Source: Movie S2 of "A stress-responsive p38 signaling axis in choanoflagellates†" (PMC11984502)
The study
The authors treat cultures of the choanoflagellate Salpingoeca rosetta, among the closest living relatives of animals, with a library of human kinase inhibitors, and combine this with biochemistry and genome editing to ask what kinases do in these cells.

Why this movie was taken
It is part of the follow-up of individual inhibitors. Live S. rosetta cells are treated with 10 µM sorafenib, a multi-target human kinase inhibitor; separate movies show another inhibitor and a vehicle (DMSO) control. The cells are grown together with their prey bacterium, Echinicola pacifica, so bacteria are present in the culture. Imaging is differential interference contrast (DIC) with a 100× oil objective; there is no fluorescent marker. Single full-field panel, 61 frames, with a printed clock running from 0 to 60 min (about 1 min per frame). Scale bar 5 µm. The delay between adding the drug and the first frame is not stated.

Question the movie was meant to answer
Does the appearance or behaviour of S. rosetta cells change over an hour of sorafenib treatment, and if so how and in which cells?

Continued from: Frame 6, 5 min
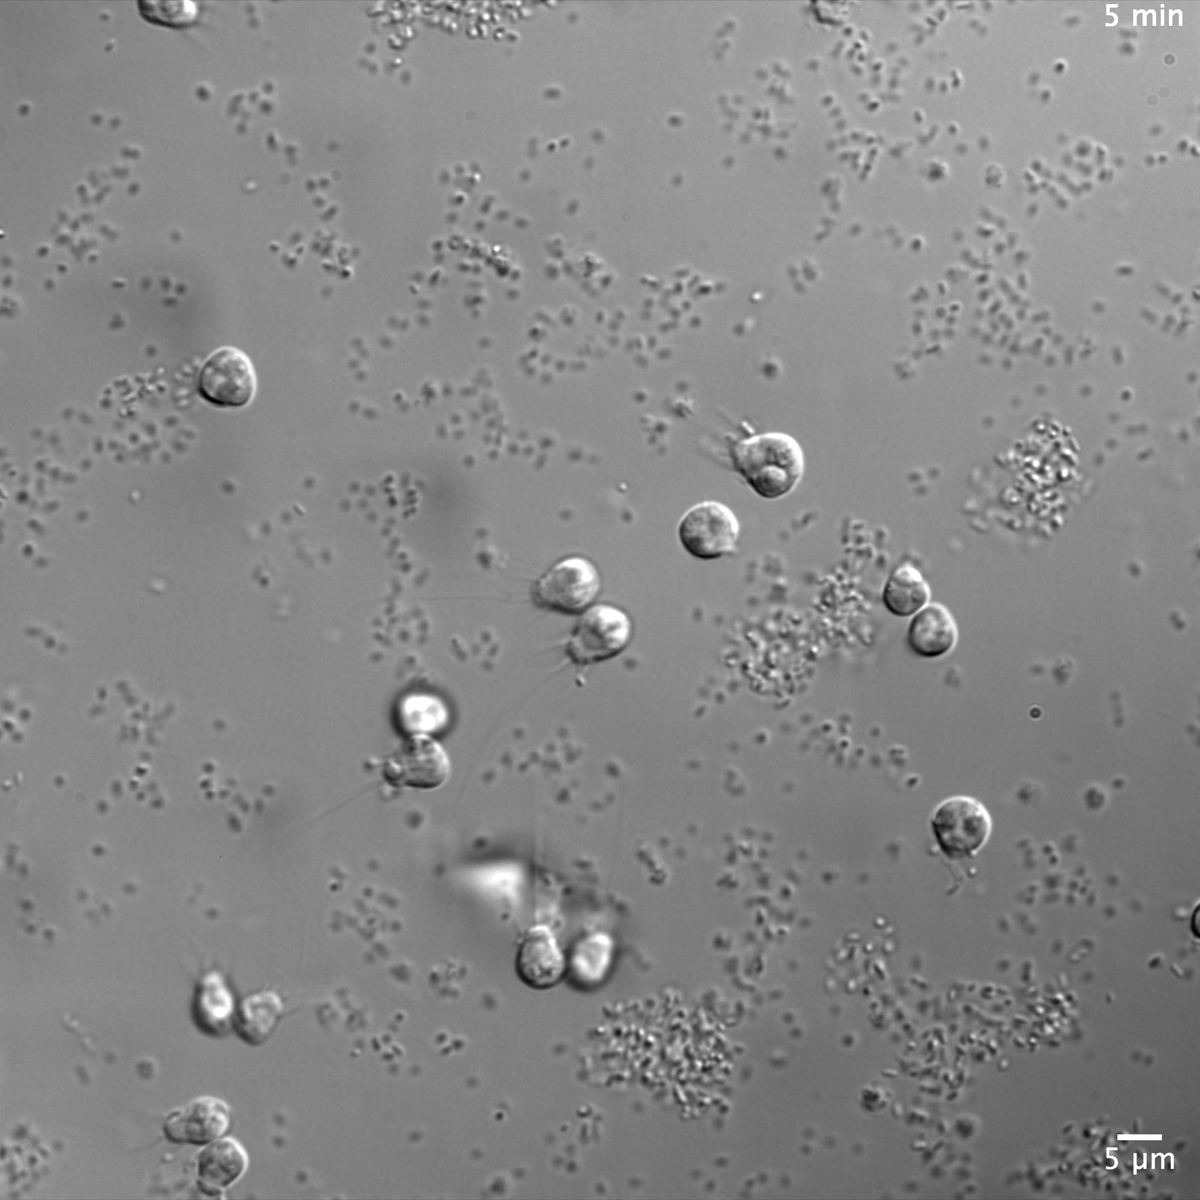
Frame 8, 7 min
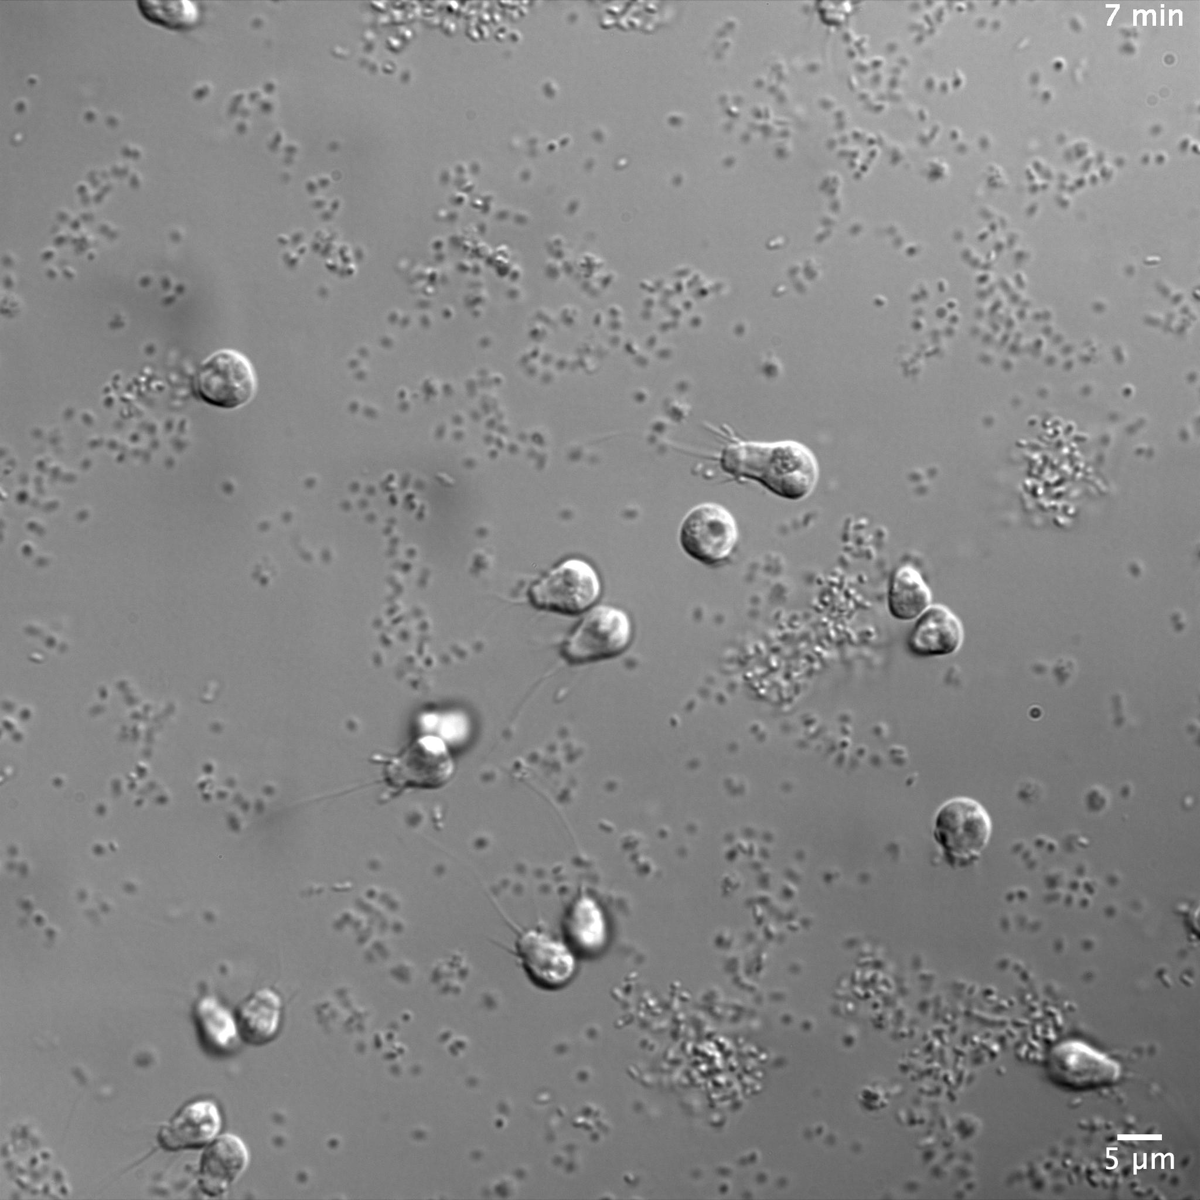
Several cells now show a broad apical neck, which could be the first shape change under sorafenib, although rolling still explains part of it. The large vacuole-bearing cell goes from nearly round, through pear-shaped, to a long flask with rods among its apical processes. Turning from a tilted to a side-on view could produce this, but so could real extension of the neck by the cortical actin beneath it; whether it persists will help decide.

In the pivoting pair, the lower cell's "bulge" now reads better as its neck seen at an angle, with *Echinicola* held beside the collar. Its partner's two-lobed blur is probably neck plus body, not evidence of division.

The lower pair has turned together, and both cells show long, curved flagella. Such distinct lines could mean slow or paused beating, or just a short exposure. Another tapered cell has arrived near the lower-right bacterial patch, so swimming probably continues.

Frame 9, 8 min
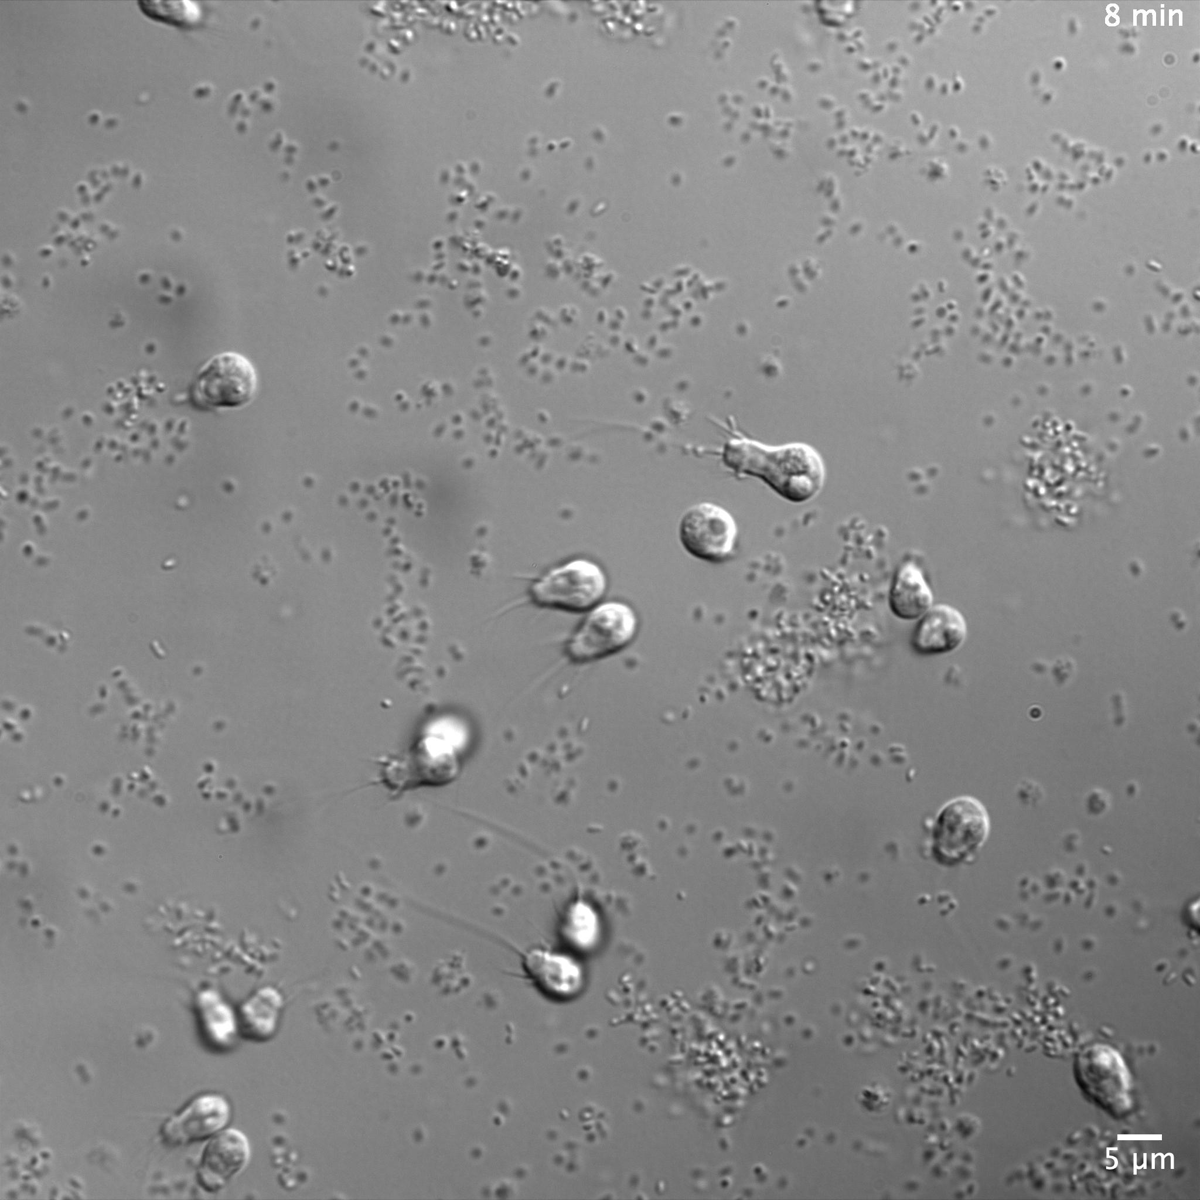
The cells are holding and probably extending their apical necks, so real elongation now looks likelier than rolling alone. The vacuole-bearing cell has kept its flask shape: it is about 11 µm long with a clearer waist, its vacuole sits in the rounded basal body, and short processes splay from the blunt apical end. The lower cell of the pivoting pair now has a similar neck, and both cells of the pair above it look more tapered. Remodelling of cortical actin, perhaps by actomyosin contraction squeezing cytoplasm apically, could narrow the neck, but this is a guess, and sorafenib cannot be credited without the DMSO control.

The response is uneven. The cell beside the flask remains round, and the isolated cell with attached rods has become ovoid, perhaps by turning.

No cell has clearly arrived or left this minute, although the lower-right cell has swung round. The lower pair's flagella still appear as long, distinct lines, consistent with slow beating, but one quiet interval does not establish lost motility.

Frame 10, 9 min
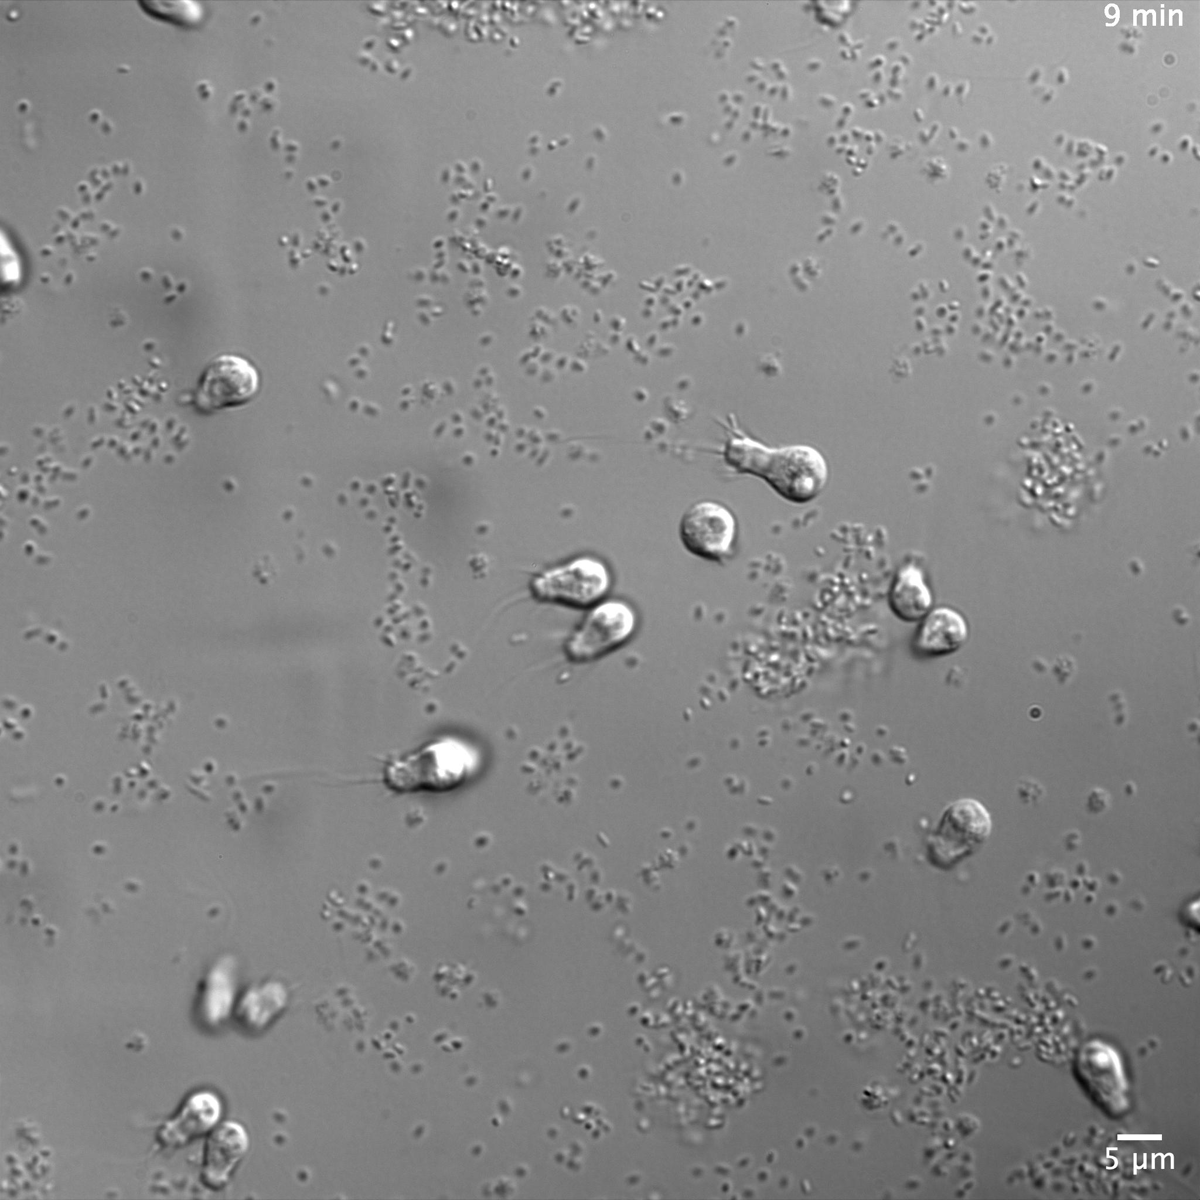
The neck-forming change now appears in more cells, making a shared contractile or cytoskeletal response likelier than rolling alone. The isolated cell, ovoid a minute ago, now has a blunt apical neck below its rounded body. Both cells of the central pair look more tapered, and one cell in the bottom-left pair has gained a distinct waist. The vacuole-bearing flask keeps its shape, so its neck is not a passing view, while the cell beside it is still nearly round. Squeezing by cortical actomyosin remains a guess, and sorafenib is not yet shown to be the cause.

The lower pair with the long, distinct flagella has left, while nearby bacterial clusters mostly held their places, so it probably swam off; clear flagellar lines therefore did not mean lost motility. Its cells may have gone together, but the departure itself was not captured. The pivoting pair has swung until its out-of-focus partner lies behind the necked cell, whose collar processes and a long flagellum persist.

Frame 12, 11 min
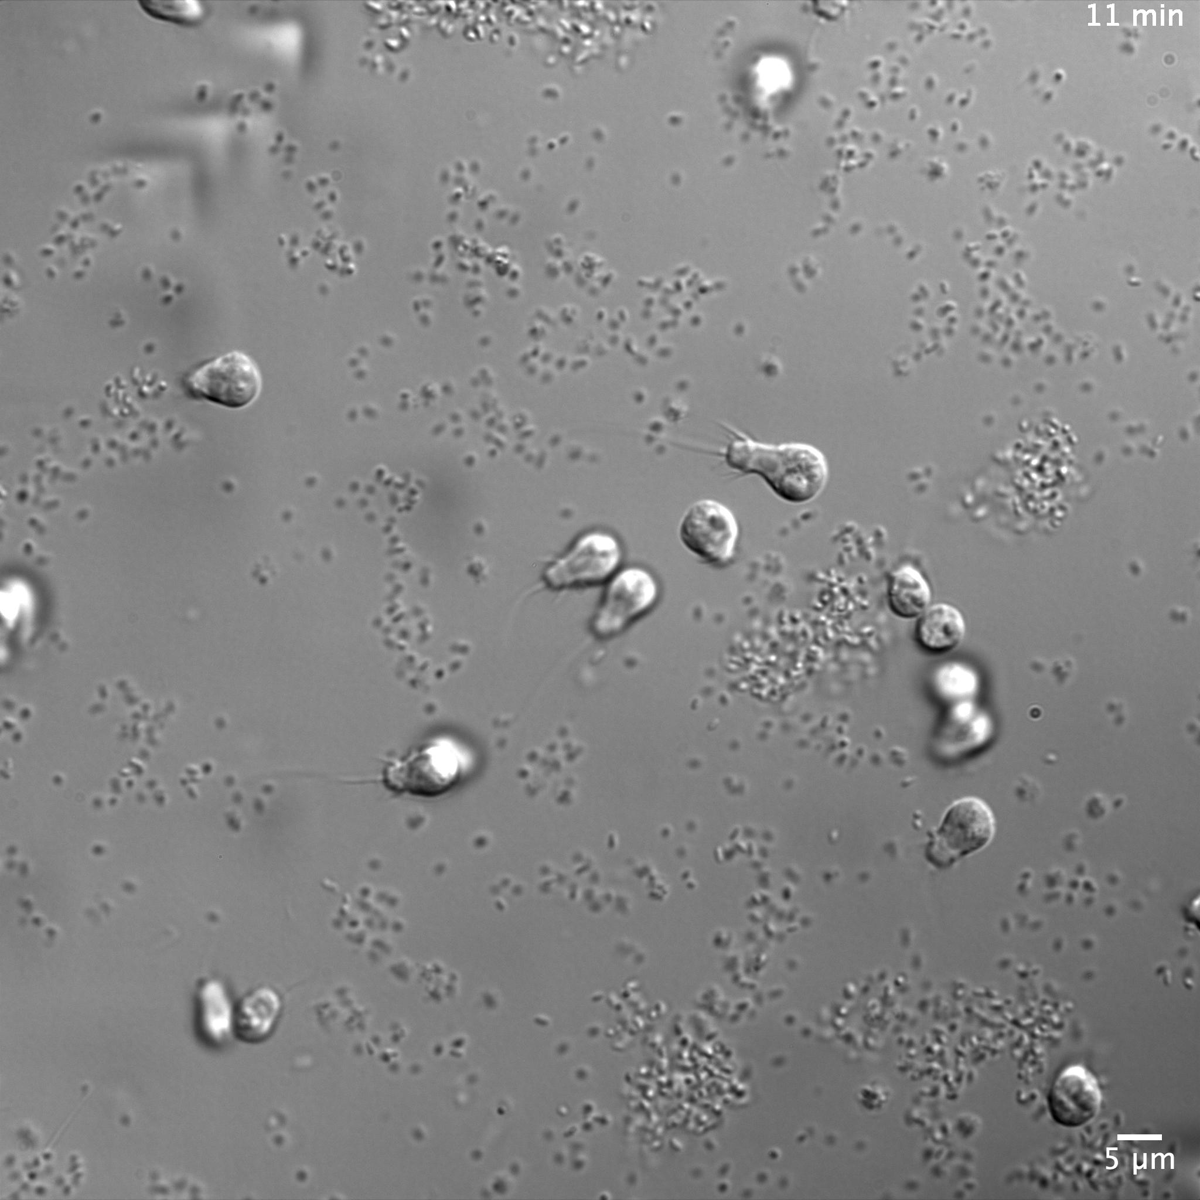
The necks are holding in most of the settled cells that I can follow, though their timing differs from cell to cell. The vacuole-bearing flask has kept its length and waist for several minutes, and both cells of the central pair are now about 10 µm long with blunt necks, having started from about 8 µm. The isolated cell keeps its neck, now sharper-edged, and the upper-left cell has become pear-shaped, pointing toward bacteria. Stable necks like these probably need a cortical actin scaffold, but nothing here shows that directly.

A few cells differ: the elongated lower-right cell now looks round, probably viewed end-on or else shortened, and the necked cell of the pivoting pair has a shallower waist, so rolling still explains part of the variation.

The rods that sat at the collars of the flask and the pivoting cell during the first minutes have largely gone, so these cells may be drawing in or holding less prey, though no uptake rate is visible. Swimming continues: the bottom-left pair, including the newly waisted cell, has left, and a blurred cluster has arrived beside the right-hand pair.

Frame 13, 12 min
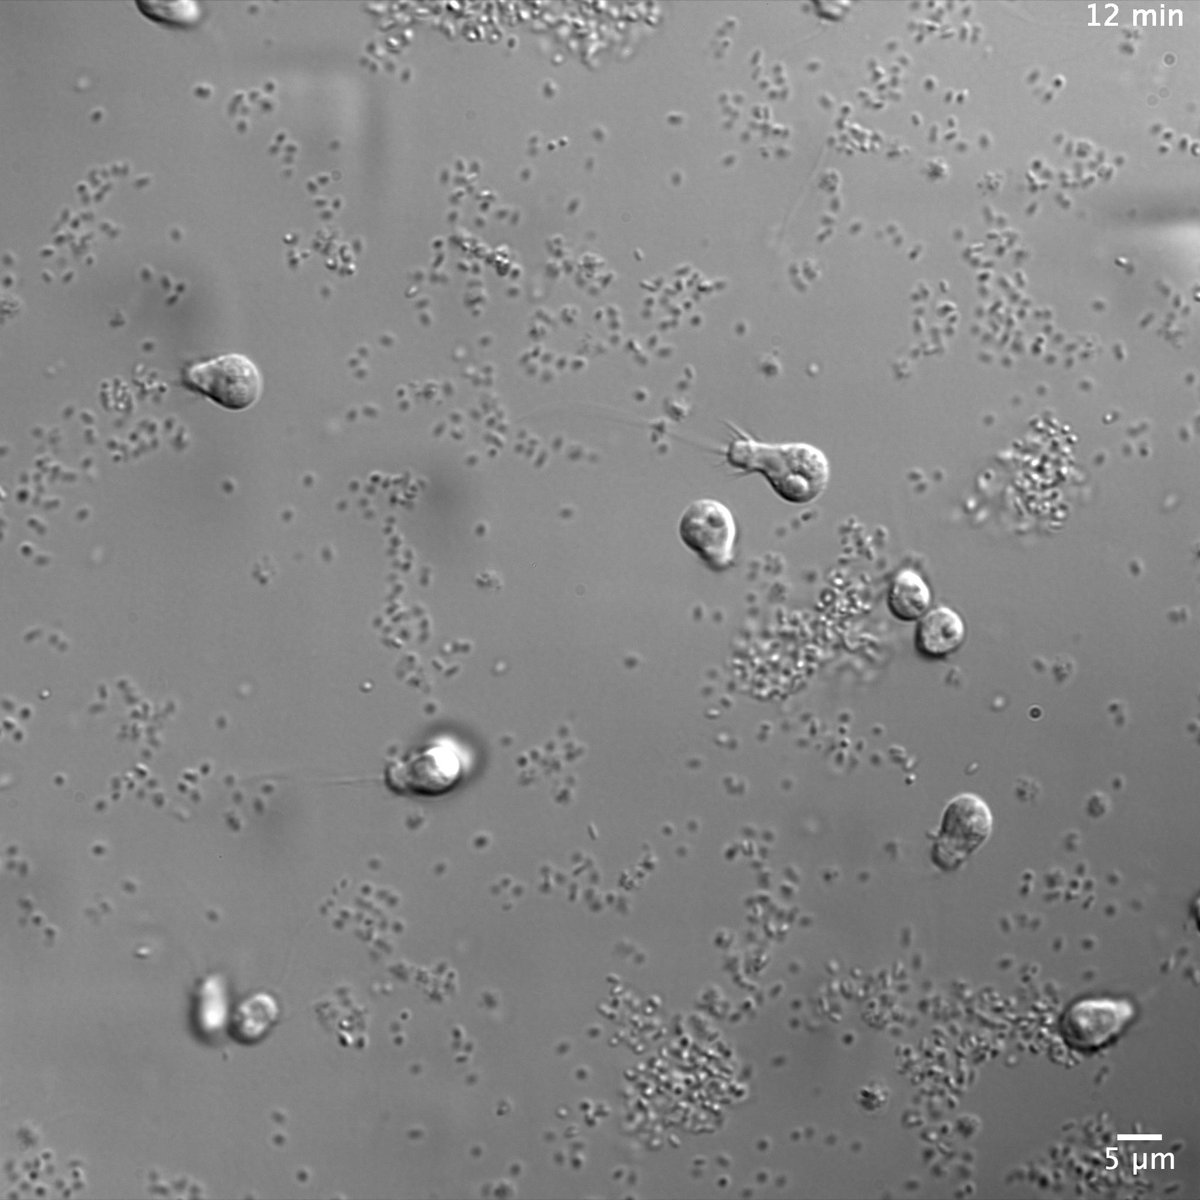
Swimming persists even in cells that have tapered, so the shape change does not by itself disable the flagellum. The central pair, narrowed at its apical ends with flagella visible a minute ago, has gone, as have the blurred cluster beside the right-hand pair and the out-of-focus cell near the upper edge. Bacterial patches held their places, so these cells probably swam off, though the departures were not captured.

The lower-right cell has shifted about 8 µm and turned side-on, and is elongated again with a fine process at its narrow end. Its roundness at 11 minutes was therefore most likely an end-on view, which weakens my alternative of shortening.

The cell beside the flask, long nearly round, now tapers to a blunt pole; rolling or a late neck could explain this. The flask and the isolated cell keep their necks, and the pivoting pair's waist is deeper again, so necks persist in settled cells. The flask's vacuole is sharply outlined, probably through a slight roll. Sorafenib's contribution remains unresolved.

